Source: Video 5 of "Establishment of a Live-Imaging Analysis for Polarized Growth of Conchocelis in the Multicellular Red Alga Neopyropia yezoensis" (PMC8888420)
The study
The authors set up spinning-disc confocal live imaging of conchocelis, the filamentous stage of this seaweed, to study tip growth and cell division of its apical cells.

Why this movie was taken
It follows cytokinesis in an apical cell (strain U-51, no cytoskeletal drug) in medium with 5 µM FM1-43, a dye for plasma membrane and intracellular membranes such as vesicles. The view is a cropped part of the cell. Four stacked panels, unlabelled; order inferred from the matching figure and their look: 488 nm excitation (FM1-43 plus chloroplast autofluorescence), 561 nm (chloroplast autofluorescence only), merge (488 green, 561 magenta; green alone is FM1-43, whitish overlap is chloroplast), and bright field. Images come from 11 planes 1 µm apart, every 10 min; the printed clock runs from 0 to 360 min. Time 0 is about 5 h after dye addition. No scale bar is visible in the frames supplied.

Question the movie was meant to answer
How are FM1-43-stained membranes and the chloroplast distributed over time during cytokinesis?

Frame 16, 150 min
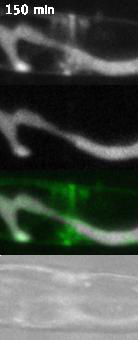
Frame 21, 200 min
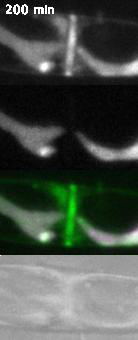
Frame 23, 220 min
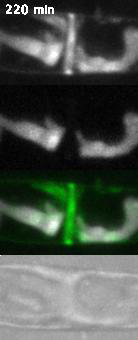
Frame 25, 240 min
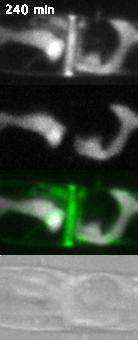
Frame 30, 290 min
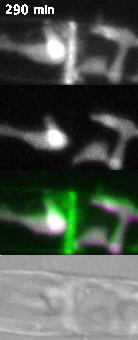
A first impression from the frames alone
Chloroplast severing and apparent furrow closure fall in the same 10 min, with no recoil of the cut ends. Seen: at 190 min the plastid is a thin bridge between two nearly meeting membrane ingrowths. At 200 min one FM1-43 line crosses the cell and the pigment is interrupted there. The gap is no wider at 220 min, and the ends later move toward the septum. Inference: the furrow may pinch the plastid, or plastid division machinery may act in step with it. Because of the 10 min sampling, any recoil would have to be over before 200 min.

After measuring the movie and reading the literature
Closing cell wall and chloroplast cut coincide
As this red seaweed cell builds a cross-wall, the ribbon of chloroplast crossing it breaks at the wall at about the time the opening closes, and the cut ends do not spread apart at first; the source paper already reports the chloroplast being divided by the furrow.

Conchocelis cells carry a long ribbon-like chloroplast that must be shared when a cross-wall forms. The first reader saw the ribbon break as the membrane partition appeared to close, with no recoil. The tests that would show cause (stalling the furrow, marking the plastid envelope or division rings, sampling in seconds) cannot be run on these movies, so mechanism stays open.

The break is real. Pigment crosses the septal plane at 190 min; at 200 min it has fallen from 69 to 16 grey levels, close to septum without chloroplast (11-12), and stays low. A synthetic gap of 0.3-0.45 µm would have been detected; a very thin or pigment-free bridge would not.

The exact coincidence did not hold. After removal of chloroplast signal, the opening in the FM1-43 line shrinks from 22 px at 150 min to 11 px at 180 min and is gone by 190 min, while pigment is still continuous. A ring of membrane around the strap would look closed in this edge-on projection, and the paper's face-on views show such an opening. Closure and severing fall within about 20 min, order unresolved, in one dye-stained division.

The gap is about 1 µm and does not widen from 200 to 220 min. Later the left stump stays beside the septum while the right wanders. This excludes slow axial retraction, not fast recoil.

Video 4, a second division at 3-min sampling, repeats the break (36-39 min) and the early steady gap, 10-14 px to 60 min. Thereafter the gap narrows, then widens to as much as 36 px, so the closeness is temporary. Before the cut the strap is pressed into a V 11 px deep, against -0.8 ± 2.2 px elsewhere on the strap. The left stump then shifts sideways more than in any other 6-min step; the right stump's shift is ordinary. Furrow pressure on the chloroplast is thus supported in one of two cells. Videos 2 and 3 show no furrow forming in the frames viewed.

Whether the furrow, a division ring or a dynamin completes the cut is untested. In Toxoplasma, constriction by the budding apparatus is needed but a dynamin-related protein must also act; in the red alga C. merolae, division rings drive the plastid.

The source paper already says chloroplasts are 'synchronously divided by the furrowing septum', may be 'physically cleaved', or may use a PD ring, and prints the decisive frames. Only the measurements are additional. I score the finding as real but already in the source paper.

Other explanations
1. Plastid-division rings (FtsZ/PD/dynamin) cut at the furrow in step with cytokinesis. For: established in the red alga C. merolae, named in the paper. Against: neck pigment in Video 5 does not fall steadily; the V in Video 4 shows pressure, though rings could still make the final cut. Untested. About 0.15 as sole cause.
2. Furrow compresses, dynamin-like scission finishes. For: Toxoplasma precedent. Against: no data here. About 0.4.
3. Strap stays joined by a pigment-poor or sub-resolution tube after 200 min. Only bridges bright enough to exceed the septum background are excluded. About 0.1.
4. Lack of recoil means a non-elastic or tethered strap. Not established: recoil within one frame is invisible, Video 4 stumps separate by about 12 px in total within 3 min (36-39 min), the left stump shifts sideways, and the gap widens after 111 min.
5. Imaging artefact. About 0.03: 488 and 561 nm agree, the septum is stable, and the event repeats in a cell not described as dye-treated.

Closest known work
Nearest, opened: PMC8888420 (source). Same cells, same event, both mechanisms offered. Left as new: only measurements, namely the gap over time, the dye-gap/pigment order, and V depth in one cell.
PMC2924399 (opened passages): Toxoplasma apicoplast is constricted by the MORN1 basal ring, but DrpA is also required; similar logic, unrelated plastid, genetic test.
PMC6424925 (opened passages): C. merolae plastid-division rings; the ring-driven rival in another red alga.
PMC7169423 (opened passages): C. merolae furrows without an actomyosin ring and uses ESCRT for abscission; concerns the cell, not the plastid.
PMC3398972 (abstract only): antibiotics let Closterium divide without dividing the chloroplast.
Ueki et al. 2009 (not opened, not found in PMC; known only as cited in the source): synchronous division in spermatogonial cells of the same species.

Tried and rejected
Order of furrow closure and plastid break: a one-frame lag measured (180-190 against 190-200 min) but not claimed as biology, because projection superimposes a ring on the strap. Monotonic neck constriction: rejected. Opening-strap match as proof of plugging: weakened. Weak 561 nm signal on the septum as residual plastid: rejected, since septum away from the strap is similar. 'Ends move toward the septum': only the left end in Video 5; in Video 4 the gap first narrows, then widens to 36 px, which corrects my earlier statement that it only narrows. Both stumps springing back: withdrawn for the right stump. Frame 30 is displaced and was not used.

